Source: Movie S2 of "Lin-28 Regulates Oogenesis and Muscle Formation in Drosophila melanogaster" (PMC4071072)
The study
The authors made deletions in lin-28, which encodes an RNA-binding protein known to act on the microRNA let-7, by imprecise excision of a P-element. They examine the mutant flies from egg to adult, including locomotion, emergence from the pupal case, abdominal muscles and ovaries.

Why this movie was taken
It belongs to the part on muscles and behaviour. It shows a homozygous lin-28dF30 pharate adult (a fully formed adult normally still inside its pupal case) that was taken out of the case with forceps. The paper says the same animal was filmed in Movie S1. This is an ordinary colour view of a whole animal on a pale background; no fluorescent marker is described. There is one panel and no control fly is mentioned. The first frame is a dark gradient, perhaps a title or fade (not certain). Many frames are repeats. No clock or scale bar is visible in the two frames seen, and frame rate and magnification are not stated.

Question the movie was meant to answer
How does the animal move its body and legs once it is out of the pupal case?

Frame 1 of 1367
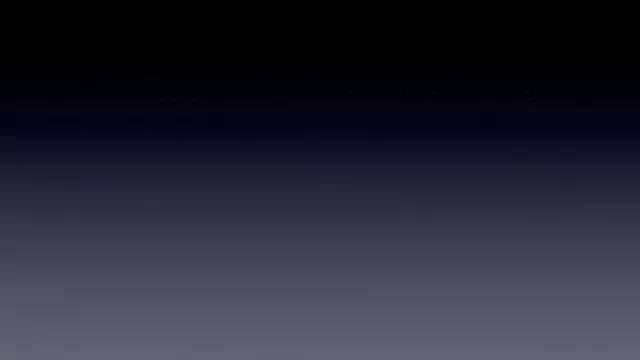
The system is a fly at the end of metamorphosis, a homozygous lin-28dF30 pharate adult that forceps have freed from its pupal case. In normal Drosophila, eclosion is driven by peptide hormones, including ETH, eclosion hormone and CCAP, which switch the nervous system into a fixed motor program. Abdominal muscles then contract in waves that drive haemolymph forward, the ptilinum (an inflatable sac on the head) swells to push open the operculum, and the body works its way out. The legs use separate thoracic circuits and muscles for walking. Some larval abdominal muscles persist to help with eclosion and die soon afterwards; in earlier work, let-7 is needed for their timely loss and for maturation of abdominal neuromuscular junctions. Lin-28 is best known for blocking let-7 maturation, so losing it could mistime this remodelling, though that link is only a possibility here.

Removing the case takes away the mechanical barrier, so the movie can ask whether abdomen and legs can still move, and in a coordinated way. It cannot by itself separate muscle from nerve defects, or genotype from handling damage, without a control. The opening frame is an empty gradient, with no animal visible, so the fly's motor state is still unknown.

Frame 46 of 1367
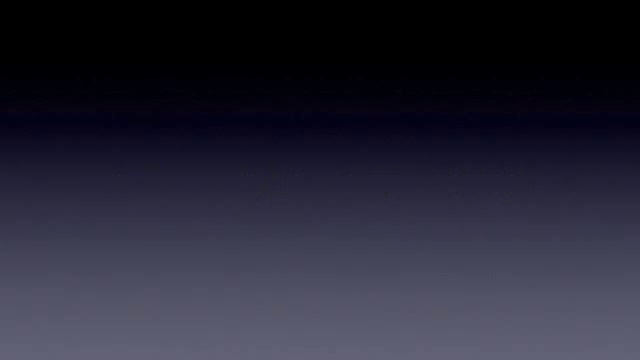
The fly is still not in view, so nothing can yet be said about its movement. Over this interval a title, "Eclosed Lin28F30/F30", appeared and faded, which confirms that the animal is homozygous for the F30 deletion, with no intact copy of lin-28 expected from either chromosome at that locus.

The word "Eclosed" needs care, because the background says forceps removed this fly from its case. Natural eclosion would show that the hormone-triggered motor program and the abdominal and head pumping had produced enough force to open the operculum and push the body out. Assisted release shows none of that. Any movement that follows will therefore test what the nerves and muscles can do without the case, and will not show that this animal completed emergence by itself.

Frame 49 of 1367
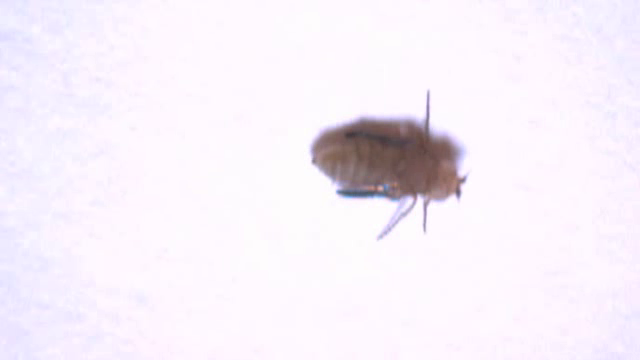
The mutant has built a complete adult body, but it is still in the state of a fly at the point of emergence. Head, thorax and segmented abdomen are formed, and slender legs reach out to both sides of the thorax, so metamorphosis has gone nearly to its end without lin-28. The wings remain narrow, dark, folded pads lying back along the abdomen, and the abdomen is pale and banded. How swollen it is cannot be read, because a soft shadow merges with one flank and broadens the outline.

In normal flies, wings open after emergence, when bursicon is released and abdominal contraction, with air swallowing, drives haemolymph into them. Folded wings therefore show that expansion has not happened yet; they cannot tell whether it has failed, because the time since release is unknown. The spread legs are no longer packed as they would be inside the case, through either the fly's own muscles or the forceps. This first view gives posture only, with no movement yet to judge.

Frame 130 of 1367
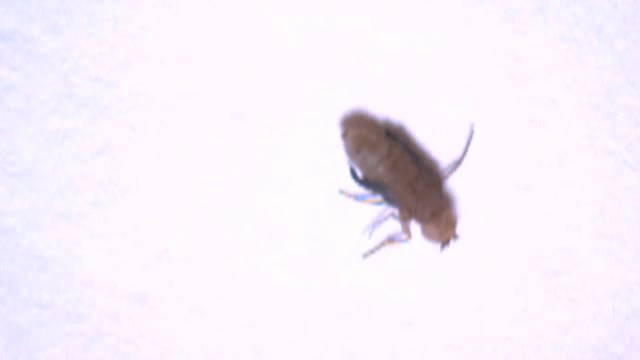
The fly is walking on a turning path. It uses its own thoracic leg motor system, with no forceps in view. One leg on the far side from the turn keeps its tip almost fixed while the body pivots past it, then is quickly reset to a more forward position and holds there: a stance and swing. On the other side, the foreleg reaches forward, sweeps back, reaches again with a blur that marks a fast swing, and ends flexed. The heading swings by about 40 degrees, but the body advances by only a small fraction of its length.

So loss of lin-28 has not abolished leg motor output or muscle contraction in this animal, and joints flex as well as extend. Turning with little progress could reflect weak or poorly coordinated stepping, handling damage, or an ordinary turn by a newly freed fly. The wings stay folded. The abdomen looks slimmer at the end, but its shadow falls along the flank at first and behind the tail after the turn, so the narrowing does not show abdominal pumping.

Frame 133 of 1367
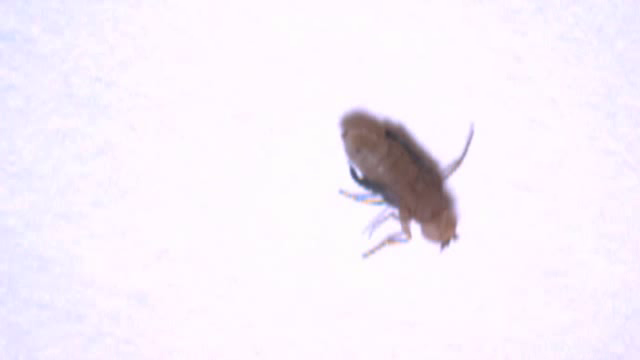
The fly shows no new movement over these three frames: the near foreleg stays bent at the knee, the opposite leg stays extended, and head, abdomen and folded wings hold the same position. Many frames in this movie are repeats, so this may be one instant shown again and not a real pause. It therefore cannot count as evidence of fatigue, weakness or a stop in the walking circuit. Even if the pause is real, holding a posture between steps is normal for a fly and could reflect either sustained leg muscle tone or passive support by the joints and the surface.

With an unstated frame rate and repeated frames, the walking speed cannot be judged.

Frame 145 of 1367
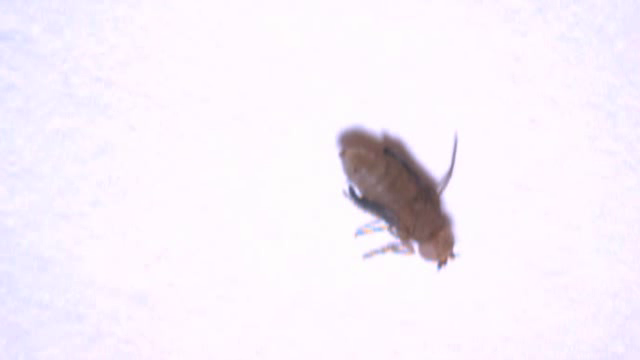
The fly takes a small step forward, about a tenth of its body length, so its leg muscles can shift the body over planted feet as well as wave the limbs. The near foreleg keeps its tip in place while the thorax and head advance, and its knee folds more tightly, as expected in stance. The near hindleg tip also barely moves. The leg between them, probably the midleg, was faint and smeared before the advance and is sharp and settled after it, consistent with a swing ending in touchdown. The advance comes in two shifts. The larger carries the head forward and a few degrees toward the near foreleg; the smaller brings the abdomen up behind it and returns the heading almost to where it began.

The extended leg on the other side does not hold its ground: its tip shifts as it angles back along the body. It may be dragging or repositioning, so two-sided coordination remains uncertain. The smeared midleg makes a true pause at the previous frame less likely; a repeated mid-step image fits better. The abdomen shows no clear pumping, and the wings stay folded.

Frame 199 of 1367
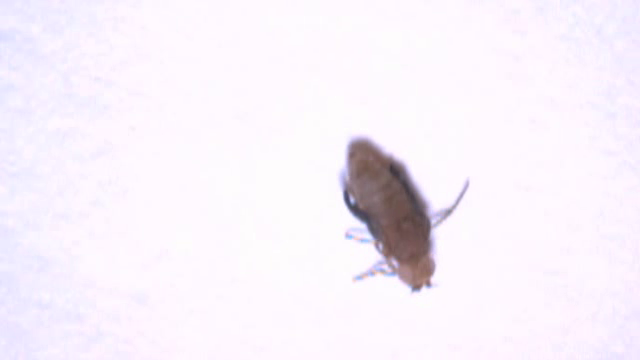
The fly resets legs on both sides and then pivots toward its near foreleg, the clearest sign so far that both sides of the thoracic motor system work. First the near foreleg straightens and reaches, then smears in a fast swing. By then the opposite leg, previously trailing along the body, has been carried forward with its knee bent. That makes simple dragging, which I suggested earlier, less likely.

The foreleg lands farther out and its tip stays put while its joints fold and the head and thorax swing toward it. Flexor muscles are probably shortening the leg against a gripping foot, pulling the body round. Most of the turn comes early, with slow creep afterwards. The near midleg tip moves little, but the opposite tip slips slightly, so its grip may be weaker or it may be yielding to the turn.

The abdomen mostly rides with the pivot, showing no clear pumping, and the wings remain folded.

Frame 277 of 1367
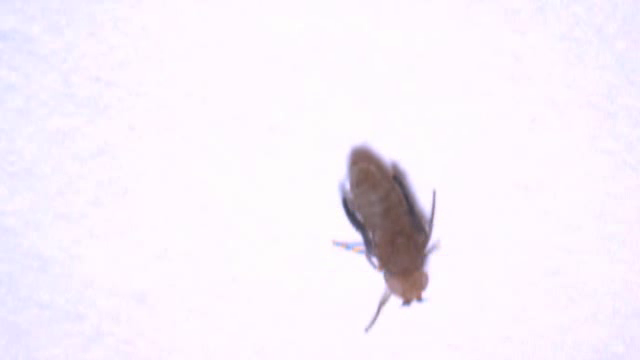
The fly moves its legs one after another, at different times on the two sides, which suggests coordination between the left and right halves of the thoracic circuit. The near midleg repositions and then holds its new tip position. The extended opposite leg folds back along the body, mostly in one quick shift, and then its tip also holds still, so the earlier slip now looks more like repositioning or yielding than a constant loss of grip. Meanwhile the near foreleg keeps its foot planted. A second leg on the opposite side, probably the foreleg, smears in a fast swing while the near foreleg still holds; only at the end does the near foreleg reach out ahead of the head.

This order fits alternation between the forelegs, but the sampled frames cannot establish a gait. The stepping moves the body little: a small early advance, then a slight turn toward the near side. Poor thrust, weak grip or simple exploratory reaching could explain this. The abdomen shows no clear pumping, and the wings stay folded.

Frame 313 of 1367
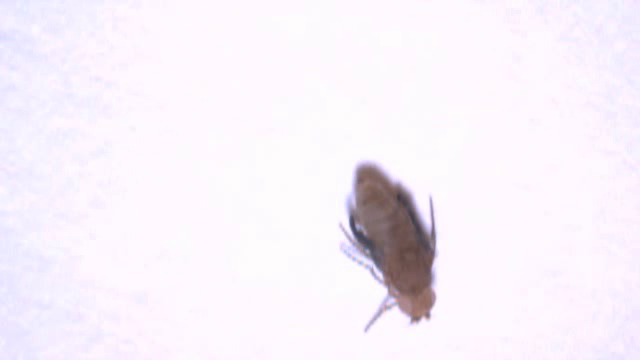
The fly turns its reach into a power stroke: the near foreleg, just extended ahead of the head, keeps its foot fixed while the body moves forward toward it by roughly a tenth of a body length. Its joints fold more sharply as the thorax approaches, so leg flexors are probably pulling the body against a gripping foot. This makes purely exploratory reaching less likely for this step. The advance comes in small increments, with the largest near the end.

The near midleg foot shifts only slightly and the leg angles backward as the body passes, so it too is probably in stance. Neighbouring legs on one side sharing stance does not look like a fast tripod gait; in normal flies such overlap is common in slow walking, so it is not by itself a mutant sign. On the opposite side, the short leg withdraws beside the thorax, while the trailing leg's tip creeps forward less than the body, so it may be pushing or partly dragged.

The abdomen is carried along without clear pumping, and the wings stay folded.

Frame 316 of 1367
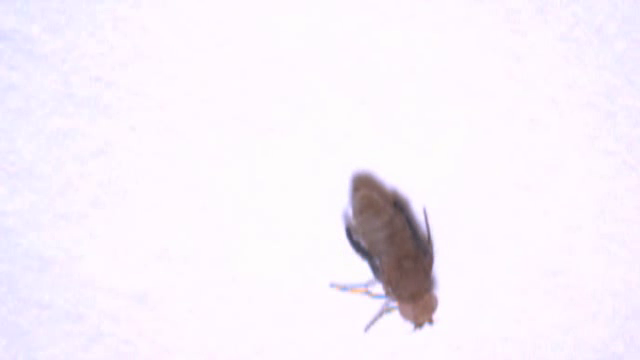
The fly now returns its near midleg to the front: the leg that angled backward as the body passed has swung forward and reaches out sideways, just behind the foreleg. The near foreleg keeps its foot in the same place while the body advances by about a twentieth of its length, so one leg supports and pulls while its neighbour recovers. This fits the back-and-forth of stance and swing, with swing muscles resetting the midleg after its power stroke. The leg is sharp again, and the paler copy beside it is probably its own shadow, meeting it at the tip, so the foot has probably already touched down.

The other trailing leg on that side, probably the hindleg, is no longer visible behind; it may have swung forward too or be hidden by the body and wing.

The opposite trailing leg's tip now moves forward by more than the body, so in this step it is carried or dragged and is not pushing against a fixed foot. Uneven support could explain the slight swing of the head away from the planted foreleg. The abdomen shows no clear pumping, and the wings stay folded.

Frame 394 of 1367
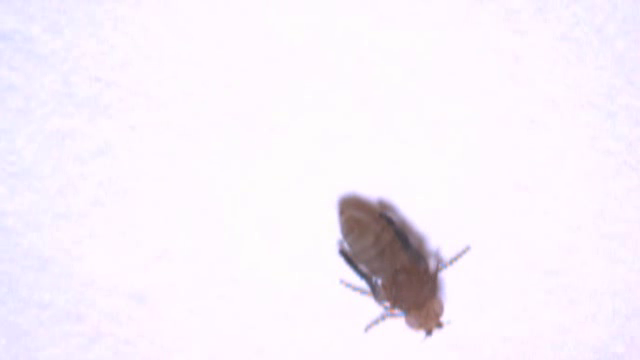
The fly brings its opposite trailing leg back into use, lifting it away from the body, swinging it forward and out, and setting it down beside the thorax with its knee bent. The leg's outward lift just before this quick swing suggests that the forward slip noted earlier was probably the end of stance or lift-off, so simple dragging is now less likely. In other insects, extension and unloading sensed by leg proprioceptors trigger this reset; similar feedback may be working here.

The new foot then holds its place while the knee opens and the leg angles backward as the body moves past it, so it behaves as a stance leg. The near foreleg foot also stays fixed, giving support on both sides. The body advances modestly and turns about ten degrees toward the newly planted leg, most clearly near the end. The leg motor system therefore still completes steps without lin-28, but each step yields little travel. Abdominal pumping and wing expansion remain absent from view.

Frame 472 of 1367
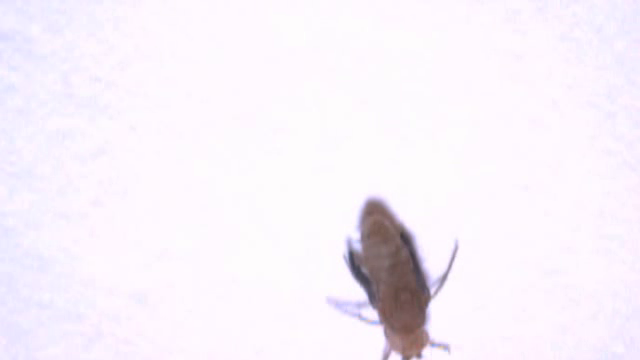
The fly strings several leg cycles together and turns its heading by about 20 degrees, with forward travel of only about a tenth of its length. The foreleg on the inside of the turn reaches ahead of the head, and the outer one then blurs in swing while the inner holds its forward position. Once the outer foreleg is forward, the inner one swings out to the side and back to the front. After this exchange the two do not simply alternate: both forelegs stay ahead of the head together while the body goes on turning. Mutual inhibition between the two sides of the thoracic circuit may time the exchange, but the sampled moments do not show a regular right-left rhythm.

Behind them, an outer leg keeps its foot almost fixed and sweeps backward as the thorax turns. The inner midleg also holds its foot nearly still, then swings forward at the end. The head moves inward while the abdomen tip moves outward, so the body mainly pivots over its supporting legs. The turn slows around the foreleg exchange, then resumes. An ordinary turn or weak thrust could explain the small advance. No clear abdominal pumping or wing expansion appears.

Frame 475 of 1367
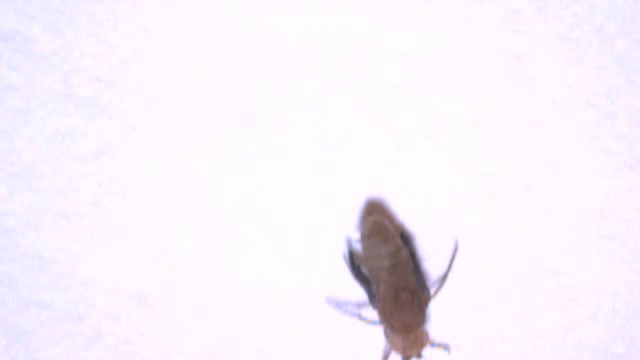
The fly shows no new movement over these three frames: head, abdomen, folded wings and every visible leg keep the same position. The leg beside the thorax, probably the inner midleg in mid-swing, keeps exactly the same smeared outline. A leg that had truly stopped would be expected to sharpen, so this is most likely one instant shown again and not a rest between steps. It therefore says nothing about fatigue, weakness or a halt in the walking circuit.

The swing noted last time is still unfinished, so it is not yet known whether this foot lands and takes load. The head has also reached the limit of the view and the forelegs are partly cut off, so right-left alternation of the forelegs will be harder to judge if the fly keeps this heading.

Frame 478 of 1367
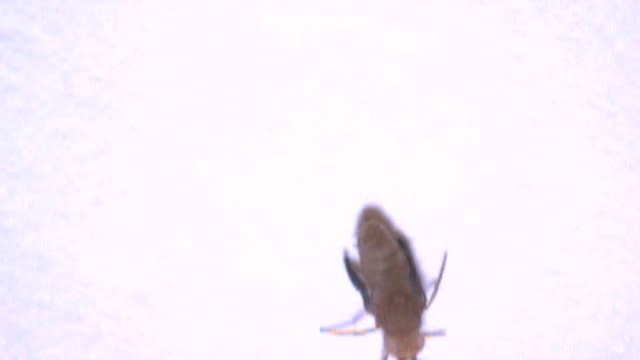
The fly finishes bringing its inner midleg forward and shifts its body ahead by about a twentieth of its length. The foot of this leg moves forward several times farther than the body, so swing muscles have carried the limb forward against the thorax. The change supports reading the previous frames as a repeated mid-swing instant. The leg is now sharp, and its paler double is probably its shadow, meeting it at the tip, so the foot has probably just been set down; whether it takes load is not yet shown.

The outer trailing leg, whose foot was nearly fixed during the turn, now moves forward a little more than the body and inward by about as much. It is probably unloading at the end of stance, though slip or drag would look the same, so it adds little thrust here. The outer foreleg now lies straight out beside the head, farther back than before, which could be a power stroke with some slip or a lifted leg being drawn back. The abdomen is carried along without clear pumping, and the wings stay folded.

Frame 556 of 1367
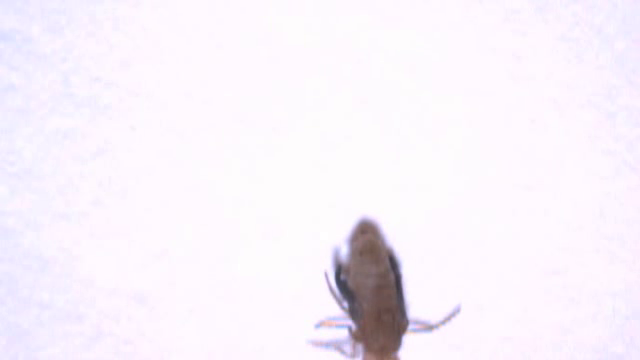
The fly loads its inner midleg and shifts into a new set of supports. The midleg foot stays nearly fixed while the thorax moves past it, which confirms ground contact. The inner foreleg then blurs in swing and appears with its knee bent and its foot roughly in place, probably sharing the load. Next, the outer trailing leg swings quickly forward and out. This supports the earlier reading that it was unloading at the end of stance, and not just being dragged. Afterwards its foot still creeps forward about as far as the body, so firm grip is not shown. Near the end the inner foreleg swings again, is set down and smears once more, while the other visible legs stay almost where they are, so this second cycle adds little travel.

An inner leg, probably the hindleg, also emerges beside the folded wing. Legs on both sides therefore keep stepping, but the body gains less than a tenth of its length and turns about ten degrees inward, nearly all of it early. The head has left view, so foreleg alternation can no longer be tested. Abdominal pumping and wing expansion remain unseen.

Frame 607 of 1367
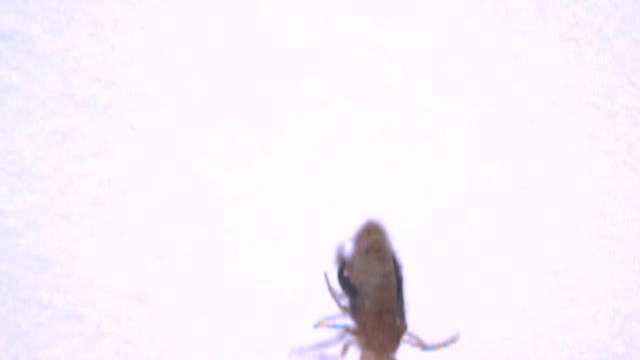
The fly keeps cycling one leg, the inner foreleg, while it otherwise stands almost still. This foreleg goes through at least two rounds of reaching and withdrawing: it is extended, pulled in, extended again with its knee bent, pulled in, and at the end smeared once more in a fast reach. Meanwhile the inner midleg and probable hindleg keep their feet in almost exactly the same places, though brief smears beside the midleg could be a limb flicking past it. Once during this, the outer leg swings its foot forward in one quick shift while the body hardly moves, then holds the new position. That holding strengthens the case for ground contact after its earlier creep.

Leg motor output is therefore active, but the visible supporting legs are not taking power strokes, so little travel is expected: the body turns only about five degrees and does not measurably advance. The repeated foreleg movement may be searching, or failed attempts to gain a load-bearing grip; its foot is too near the edge of view to tell. The abdomen shows no clear pumping, and the wings stay folded.

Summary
In a walking fly, thoracic circuits alternate stance, when a planted leg moves the body, with swing, when the leg resets. Eclosion relies instead on a hormone-triggered program of abdominal and head pumping. This homozygous lin-28dF30 fly, first seen at frame 49 after forceps release, used mainly the leg system. It pivoted about 40 degrees by frame 130 and stepped over a planted foreleg by 145. By 199 it had reset legs on both sides, and by 313 it had pulled itself toward a fixed foreleg. By 394 the opposite leg swung, landed and supported the body, and by 472 the forelegs exchanged places once during another pivot. From 556 to 607 the inner foreleg cycled while the other visible legs mostly stood. Between frames 133 and 607 the fly turned about another 40 degrees net but travelled less than about one body length. The rest of the movie, viewed more coarsely, shows it partly leaving the view and returning while turning on in the same direction: about two-thirds of a full turn in all, with a net shift of little more than one body length. No clear abdominal pumping or wing expansion appeared. Frame rate is unstated, so times are frame numbers.

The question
The movie answers it partly. Out of its case, the fly moves itself with bilateral stance-and-swing stepping, pivots and short forward pulls. Legs on both sides swing and bear load (199, 313, 394). Foreleg exchanges (277, 472) fit left-right coordination, but the forelegs also stay forward together, so regular alternation is not shown. Basic stepping and contraction therefore persist without lin-28, but most movement goes into turning. The abdomen is mostly carried along, although small contractions could be missed and a shadow changes its apparent width. Repeated frames prevent measures of speed or pauses. Movie S1, of the same animal in its case, likewise shows legs and head moving while the covered hind part stays still. Without a control, neither movie can tell whether the poor travel comes from genotype, immaturity or handling, or why this fly did not emerge unaided.

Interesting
First, the fly's net turn is to the same side throughout, and one foreleg cycles repeatedly against standing legs (556–607). Uneven strength, grip or load feedback between the two sides could cause this; handling injury to one side and searching are other explanations. I am fairly sure of the observation but unsure of the cause. Film foot contacts and ground force in mutants, equally handled controls and rescued flies, and ask whether mutants share a turning side.

Second, the legs step while the abdomen shows no clear pumping. Abdominal muscle or its innervation may be more affected than the legs, or the eclosion program may simply be off. Confidence is low. Apply ETH or eclosion hormone, image abdominal muscle calcium, and restore lin-28 separately in muscle and neurons.

Third, the wings remain folded to the end. Bursicon release or the abdominal pumping that fills wings could be impaired, but time since release is unknown, and a normal fly also emerges with unexpanded wings (PMC2942807). In that study, strong loss of the bursicon receptor left pharate adults trapped and some flies with flaccid legs; the legs here flex, plant and hold, so such a severe leg defect is not evident. I am sure the wings stay folded, not that expansion fails. Film for hours beside forceps-freed controls, assay bursicon in haemolymph, and test whether injecting it opens the wings.

